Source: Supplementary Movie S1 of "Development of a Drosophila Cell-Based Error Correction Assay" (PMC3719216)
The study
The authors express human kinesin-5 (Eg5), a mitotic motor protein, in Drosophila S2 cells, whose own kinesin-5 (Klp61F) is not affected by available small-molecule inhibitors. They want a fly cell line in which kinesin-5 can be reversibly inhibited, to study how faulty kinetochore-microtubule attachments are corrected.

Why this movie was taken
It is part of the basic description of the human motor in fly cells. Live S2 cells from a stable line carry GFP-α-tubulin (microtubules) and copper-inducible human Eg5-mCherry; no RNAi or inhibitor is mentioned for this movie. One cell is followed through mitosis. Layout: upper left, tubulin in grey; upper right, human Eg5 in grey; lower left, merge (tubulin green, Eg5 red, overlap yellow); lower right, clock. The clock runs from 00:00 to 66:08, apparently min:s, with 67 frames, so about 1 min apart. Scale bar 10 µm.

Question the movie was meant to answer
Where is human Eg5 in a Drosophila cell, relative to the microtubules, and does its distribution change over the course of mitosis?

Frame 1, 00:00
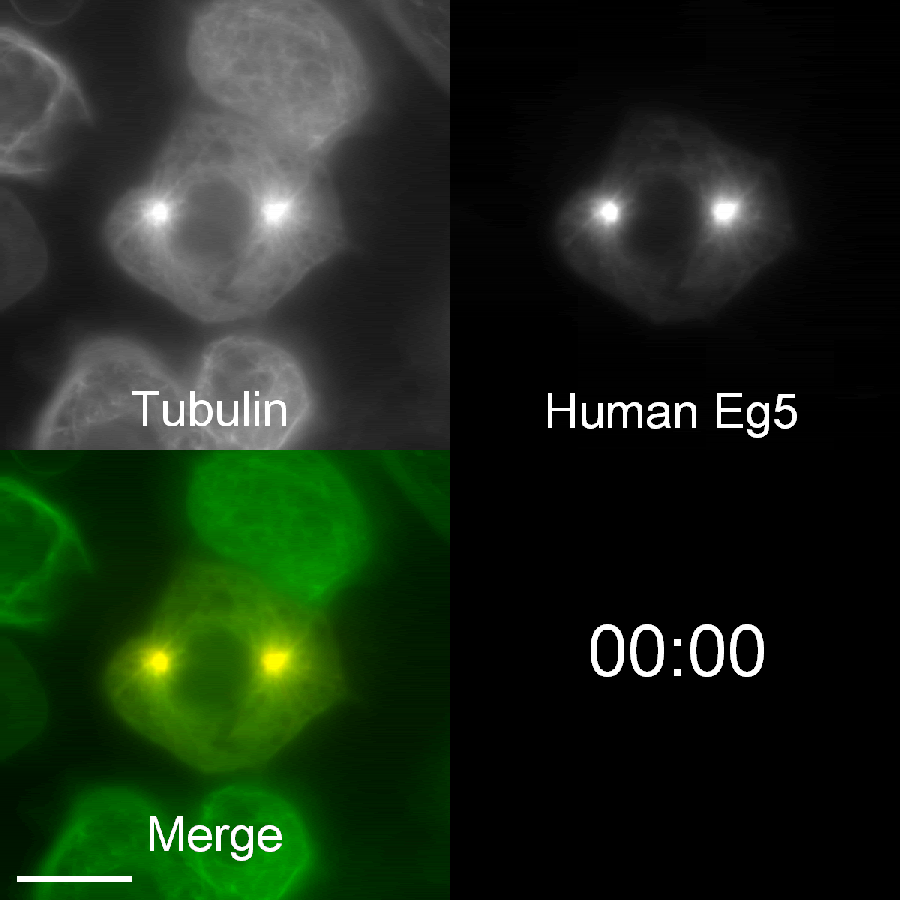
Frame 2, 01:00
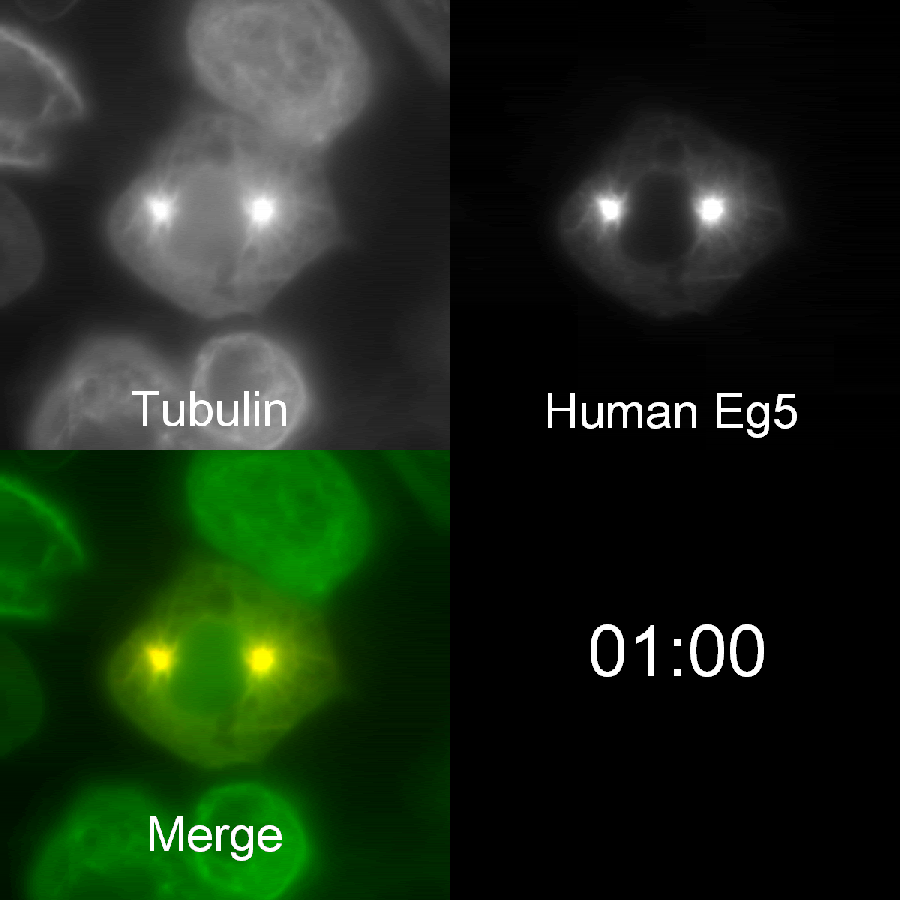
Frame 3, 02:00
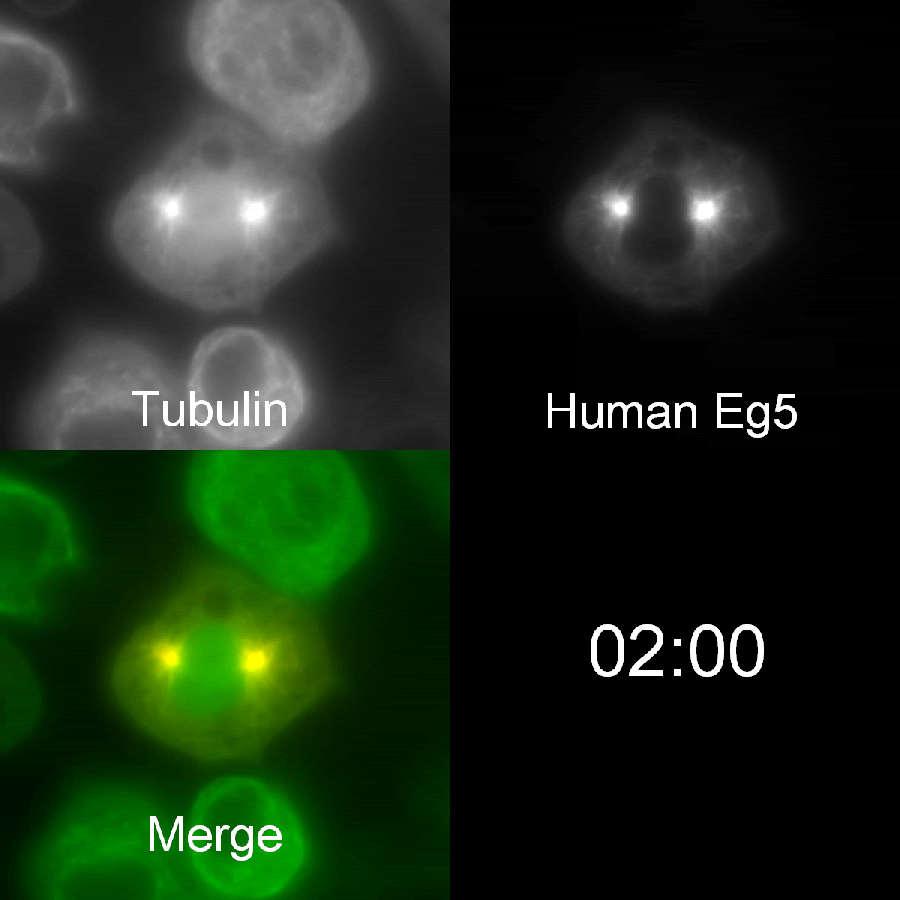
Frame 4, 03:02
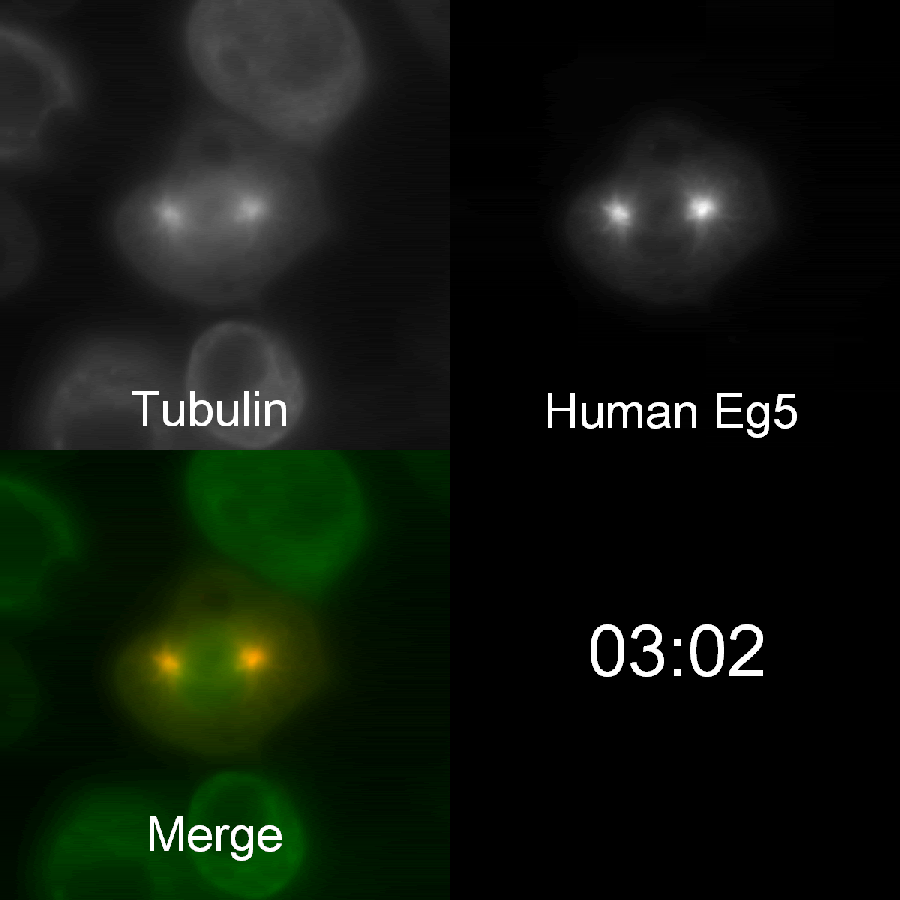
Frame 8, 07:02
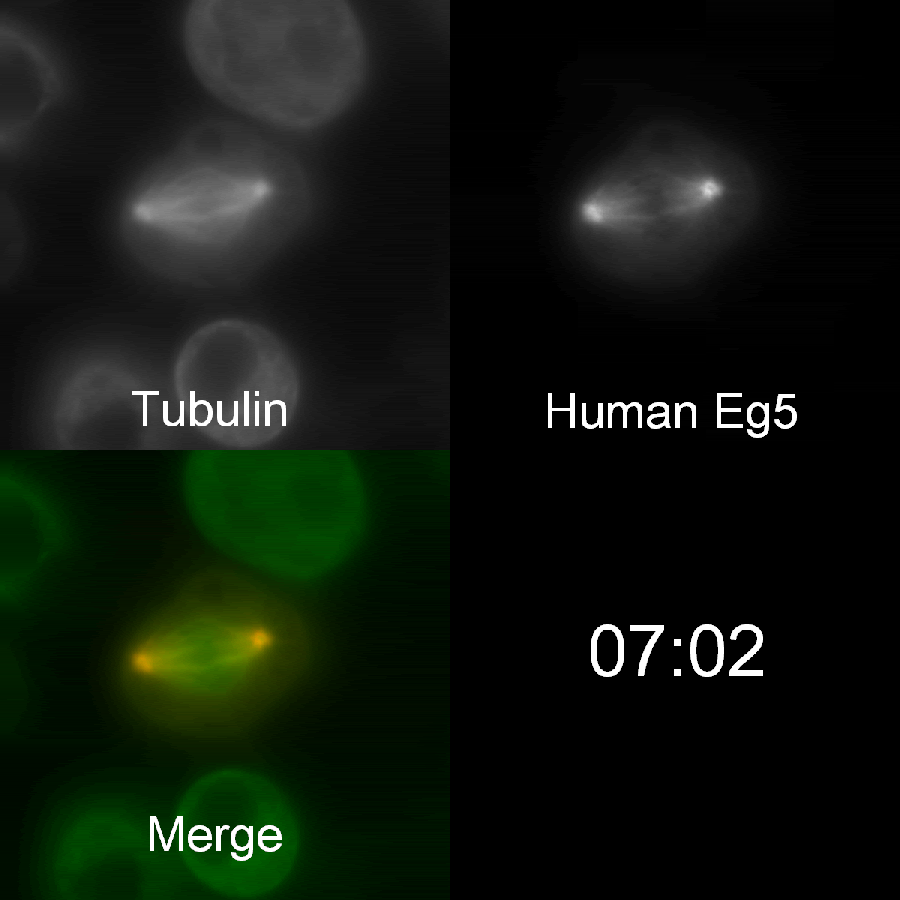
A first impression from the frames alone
Tubulin enters and concentrates in the nuclear space about two minutes before Eg5. Seen: the nuclear region excludes both proteins at 00:00. It fills with smooth tubulin by 01:00 and is tubulin-rich by 02:00 while Eg5 remains sharply excluded; the Eg5 boundary fades only by 03:02. Established: S2 mitosis is semi-closed, and soluble tubulin collects in this space after the envelope opens (PMC6003134). Inference: the envelope may open in steps that pass dimers before large tetramers, or Eg5 may be held back by binding microtubules outside. The delay would postpone motor access to the first internal microtubules.

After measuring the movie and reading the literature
Tubulin enters the nucleus before human Eg5
In the one fly cell filmed entering division, the microtubule building block filled the nuclear space between one and three minutes before the larger human motor Eg5 did, which may mean that the nuclear envelope first becomes leaky to some proteins and only later to others.

This rests on 1 of 1 cell, and the tests that would show the cause (envelope marker, inert tracers of graded size, mutant Eg5, faster imaging) cannot be run on these data. The order of entry is seen; the mechanism is untested.

When a fly cell enters mitosis its nuclear envelope opens without fully disappearing, and soluble tubulin is known to collect in the nuclear space. At 00:00 the nucleus is darker than nearby cytoplasm in both channels (0.76 tubulin, 0.69 Eg5). By 01:00 tubulin is level (1.02) and by 02:00 well above (1.44), while Eg5 is at 0.62 and 0.69. Eg5 reaches 1.15 at 03:02 and 1.58 at 05:02. In a fixed box nuclear Eg5 is 30, 28, 32 while tubulin goes 68, 90, 124, and that Eg5 level is about what is seen at a vacuole. The lag is between 1 and 3 minutes; "two minutes" is a midpoint.

Some measurements weaken this. Against cytoplasm nearer the cell edge the Eg5 ratios are only 0.94, 0.77 and 0.88. Nuclear Eg5 rises a little by 02:00, from glare or slight entry. Focus may have drifted in the first frames, and brightness falls between 02:00 and 03:02 (0.52x in tubulin). The divergence precedes that fall and appears within single frames, so I judge it real.

The nuclear tubulin carries no clear Eg5, although Eg5 decorates the asters brightly, so it is most simply soluble (inference). The best explanation is a first stage of envelope opening that passes tubulin but not Eg5. Size would fit, since the Eg5-mCherry tetramer is several times heavier than the tubulin dimer, but charge would too: in worm oocytes GFP tetramers of altered charge enter minutes late. The main rival is Eg5 held on microtubules outside an already open envelope; a free pool should still lift the nucleus quickly, but that pool was not measured. The suggested delay in motor access to internal microtubules was not tested.

None of the sampled frames of five other movies shows an Eg5 cell entering mitosis. The paper prints the key frame in Figure 1B (02:00) without remark in the passages read; the supplement is primers. Tubulin accumulation in S2 nuclei and staggered protein entry are both known. What is left is the specific order, tubulin before human kinesin-5, in one S2 cell; the closest S2 study could not be opened.

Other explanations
1. Eg5 held back by binding microtubules outside an already open envelope (about 25%). For: asters and cytoplasmic fibres are strongly labelled in frames 1-3; shallow exclusion in the fixed-box measure (0.94, 0.77, 0.88) leaves room for it. Against: a free pool should cross 5 um in seconds and lift the nucleus well above the floor; only a slight rise is seen by frame 3. The free pool was not measured.
2. Same opening time, different affinity (about 12%): tubulin is drawn in by Chromator, another binder or organelle exclusion, and Eg5 enters only with microtubules. Against: in frame 4 Eg5 fills the lower lobe smoothly before fibres are resolved there.
3. Artefact of focus, channel-specific offset, channel delay, display step or glare (about 8%). Display step is real but follows the divergence; some focus drift is possible; channel order is not stated.
4. Overexpression or the human/mCherry construct: may add to any of these; untested.

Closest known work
Nearest: PMC11222656 (opened). In C. elegans oocytes tubulin concentrates in the nuclear volume at envelope opening, and GFP tetramers of different charge enter at different times (about 2 min, about 7 min, longer). Same: staggered protein entry through an opening envelope. Differs: worm meiosis, artificial probes. Left as new: the order tubulin, then human kinesin-5, in one S2 cell.
PMC6003134 (opened): soluble tubulin, Megator and Mad2 accumulate in the nucleoplasm soon after fenestration (citing earlier work); the tubulin half is thus known; no late-entering motor in the passages read.
PMC4114980, PMC6261614 (opened): Chromator binds free tubulin; no barrier up to 2000 kDa after breakdown in fly embryos.
PMC10355831 (opened): stepwise pore disassembly in worm embryos.
PMC10216430 (opened): permeabilisation in Dictyostelium.
Schweizer 2015 (S2 cells), cited in PMC11222656, could not be opened; the guessed id failed. Lenart 2003, Yao 2012, Hayashi 2012 known only through these citations.

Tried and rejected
Display step as the cause: real at frame 3-4 but after the divergence. Out-of-focus astral microtubules as the nuclear tubulin: would carry Eg5. Focus drift: not ruled out (neighbour 0.55 to 0.49), but does not readily explain opposite channel behaviour. Glare: compared with a vacuole, an approximate control. Pole-midpoint profiles dropped because aster glare dominates. Frame-1 segmentation leaked towards the right pole and the frame-3 mask was shifted onto frames 4-6, so only the lower lobe was used. Other movies gave no mitotic entry in sampled frames.

